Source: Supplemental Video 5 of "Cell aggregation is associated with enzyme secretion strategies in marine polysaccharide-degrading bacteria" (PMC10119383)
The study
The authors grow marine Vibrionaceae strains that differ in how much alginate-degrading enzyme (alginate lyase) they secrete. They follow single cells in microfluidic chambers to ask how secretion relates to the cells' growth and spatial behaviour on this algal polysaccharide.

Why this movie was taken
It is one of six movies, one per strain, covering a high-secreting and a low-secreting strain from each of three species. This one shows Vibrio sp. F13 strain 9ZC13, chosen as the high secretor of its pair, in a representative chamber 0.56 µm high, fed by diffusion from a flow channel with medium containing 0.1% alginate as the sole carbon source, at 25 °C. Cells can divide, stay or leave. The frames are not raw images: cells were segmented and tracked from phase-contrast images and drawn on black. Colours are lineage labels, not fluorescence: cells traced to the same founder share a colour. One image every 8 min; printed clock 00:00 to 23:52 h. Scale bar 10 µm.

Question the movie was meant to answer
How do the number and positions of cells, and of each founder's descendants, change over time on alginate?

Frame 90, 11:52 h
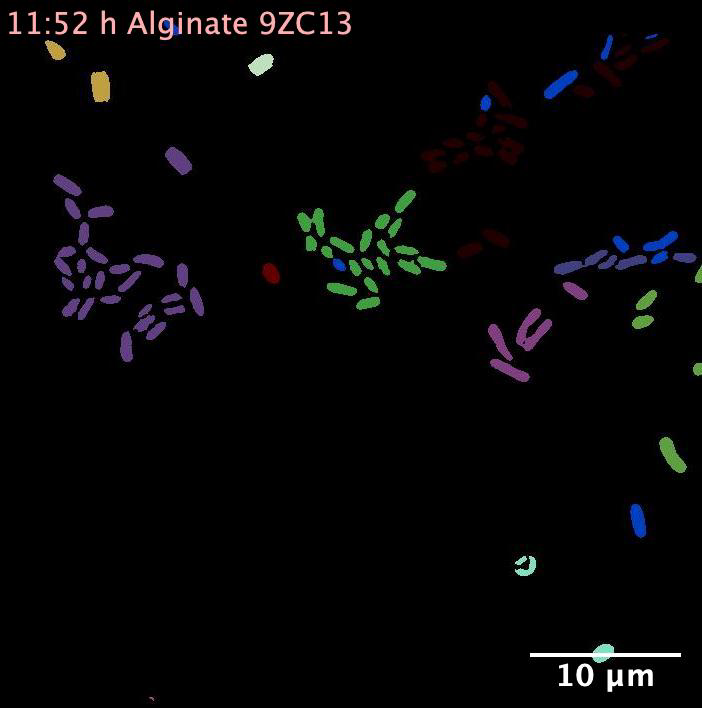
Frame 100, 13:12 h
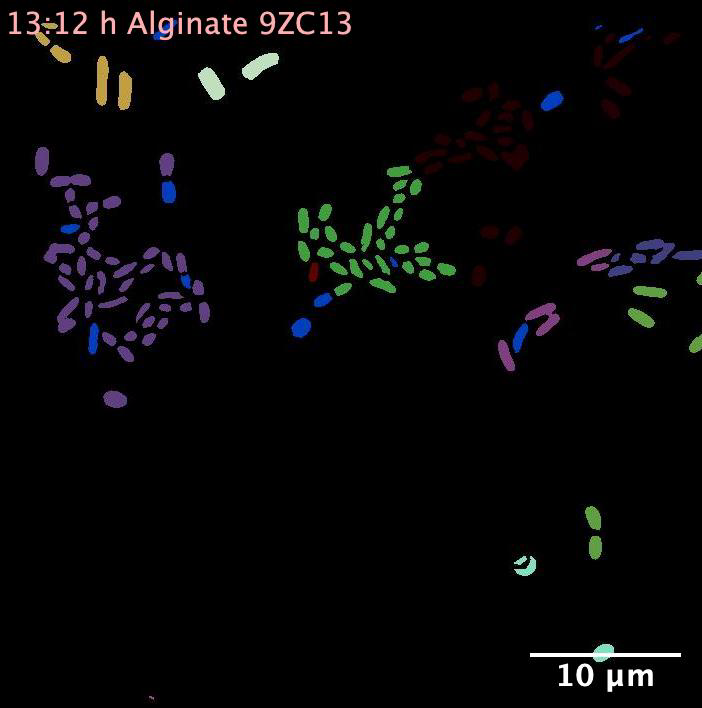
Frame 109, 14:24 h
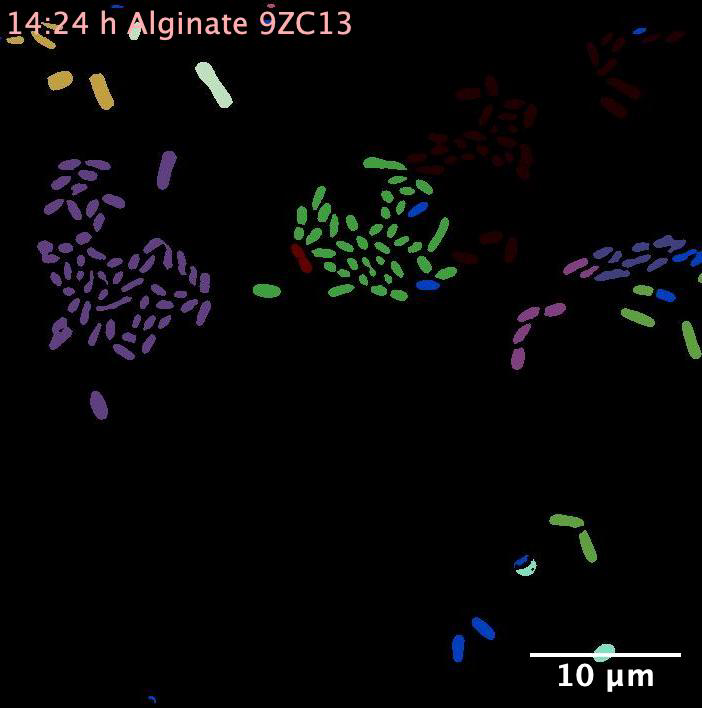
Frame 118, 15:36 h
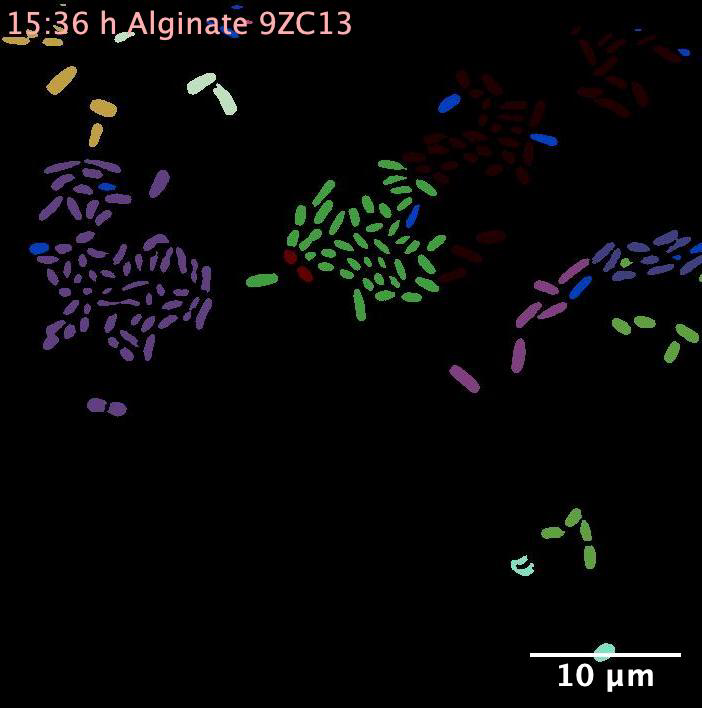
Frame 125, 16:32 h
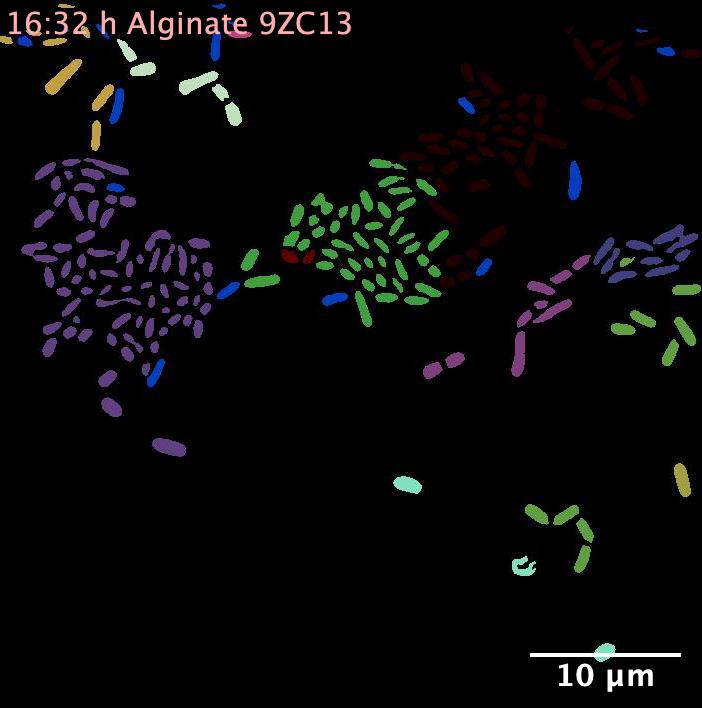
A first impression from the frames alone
A resident cell divides repeatedly, sheds cells and keeps its place. From about 11:28 h a wide pale-labelled cell or pair holds nearly the same site for over 12 h. It lengthens and divides (for example by 14:56, 16:32, 19:36 and 21:36 h), yet the site keeps returning to one long, often dumbbell-shaped cell or a pair. The lone right-edge cell likewise loses a sister by 17:36 and 21:04 h, and one of two daughters below the left cluster leaves by 21:52 h. This could reflect unequal daughter fates, for instance one pole carrying the adhesive and the newborn swimming off. In other bacteria polar appendages can give sisters different adhesion. Which pole leaves cannot be seen here, and independent random leaving would also give many one-stays, one-leaves outcomes.

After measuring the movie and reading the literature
One-stays, one-leaves is no commoner than chance
A few bacteria in the empty part of the chamber keep a site for hours while relatives vanish, but "one sister stays, one leaves" followed only 6 of 25 isolated divisions, no more than chance predicts, and which end of the parent the leaver came from showed no consistent pattern.

What cannot be tested comes first: the frames are masks every 8 min, one chamber per strain, without raw images or mutants. Why a cell leaves, and whether pili or flagella matter, is untested.

Vibrio cells in these thin chambers can stick to the glass, divide and depart. The first reader noticed a pale-labelled site that kept one cell or a pair for hours while others vanished, and suggested that one daughter inherits a polar adhesive.

The site is real but partly misread. A cell settles at frame 93; the cell at 87 is a neighbour. It divides at 14:32, 16:32 and 19:36 h. After the first division both daughters stay until the next round; after the second, the inner one leaves the site within about 25 min. At 19:28-19:52 h a third cell lies against the pair and one of three disappears, so descent afterwards is uncertain. The dumbbell near 21:00 h is two touching cells, and 21:36 h is a loss, not a division. The right-edge cell loses a sister once but keeps both at its next division; the 21:04 h loss belongs to a later arrival. The lower-left loss is real.

Do daughters have unequal fates? Following both for 80 min after 25 isolated divisions, both stayed in 15, one left in 6, both left in 4. Independence predicts about 10 one-leavers. Across 20 settings one-leavers exceeded expectation slightly in 4 and never significantly. The other three scored movies gave 0 of 5, 2 of 8 and 0 of 10, too few alone. The scoring finds the visible losses at 98, 129, 154 and 157, but two of the pale site's three divisions had neighbours and fell outside the isolated set.

Poles: sole leavers with known pole were 6 new and 13 old in the main movie, and 27 new and 17 old in three others: 33 to 30 overall. These are mostly clustered cells. The one isolated main-movie case, and the pale site's second division, do fit new-pole leaving, so a weak bias among isolated cells remains open.

Newly appeared isolated cells vanish in the next frame in 89 of 181 cases; those linked for 80 min or more vanish in 3 of 240 cell-frames. Newborns at 4-9 frames lost 12 of 78, which breaks a simple decline. Inference, not simulated: settled cells that divide every two to three hours can keep a site by chance.

The paper already describes dispersal after division; PMC11493405 describes it in a related strain. Only the null sister and pole counts are new. Polar inheritance is unsupported rather than excluded.

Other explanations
1. Polar adhesive, new-pole daughter leaves (about 0.07). FOR: the only isolated main-movie case scored automatically (frame 98) is a new-pole leaver, 1 of 1, and by eye frame 125 at the pale site agrees. Movies 6, 3 and 4 lean that way, 7:2, 5:4 and 15:11 new:old sole leavers (27:17). AGAINST: main movie 6 new, 13 old; all four movies pooled 33 new, 30 old (sums of). The right-hand, older-pole cell leaves the pale site at 163, though the occupant's identity is doubtful. Tracked cases are mostly in clusters, so isolated cells are barely tested and a weak bias there is not excluded.
2. Re-occupation or label swaps (about 0.35 that it affects the pale site after 147). FOR: visitors at 147-150, 156 and 174. AGAINST: the site cell is continuous over 93-146.
3. Sisters sharing fate (about 0.12). FOR: one-leavers below expectation, lower-tail P 0.053 (main, isolated, 6 v 10.1), 0.009 (movie 3, crowded, 35 v 46.2), 0.019 (movie 4, crowded, 65 v 76.1). AGAINST: none in the crowded main set (18 v 18.9) or movie 6 crowded (2 v 1.8), none at 24-40 min. No correction for many tests; pooling loose and sticky cells or joint tracking failure would mimic it.
4. Mask merges: seen for the 157-162 dumbbell; cannot explain the complete disappearances at 133 and 159.

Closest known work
Nearest opened besides the source: PMC11493405 (passages), Vibrio cyclitrophicus ZF270 in microfluidic chambers; on alginate cells often do not disperse after division, digested alginate makes them motile and disperse. Same behaviour; different strain; no sister or pole scoring in the passages read.
Source PMC10119383 (opened in part): dispersal after division and chamber leaving; no sister scoring found. Left as new: only the sister-fate and pole counts made here, which are null.
Not opened, title or abstract only: PMC7042694 (P. aeruginosa reversible attachment and progeny tracking; closest by topic, details unchecked); PMC9568603 (Caulobacter stalked and swarmer daughters); PMC8282333 (V. cholerae MSHA pili evenly distributed).

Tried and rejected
Excess of unequal sister fates: 20 window and distance settings, none significant. Pole rule: four movies, inconsistent. Unusually long resident: two touching cells. Start at 11:28 h: another cell. "Halved" divisions as fast sister loss: 32 main-movie cases gave 8 one-leavers v 15.7 expected, but at least one is a linking error. Adding them elsewhere (counts from a check, expectation by hand) gives 2 v 2.9 (movie 6), 7 v 11.4 (movie 3), 5 v 9.8 (movie 4), still no excess. Failed runs: checks. Movies 1 and 2 not scored.

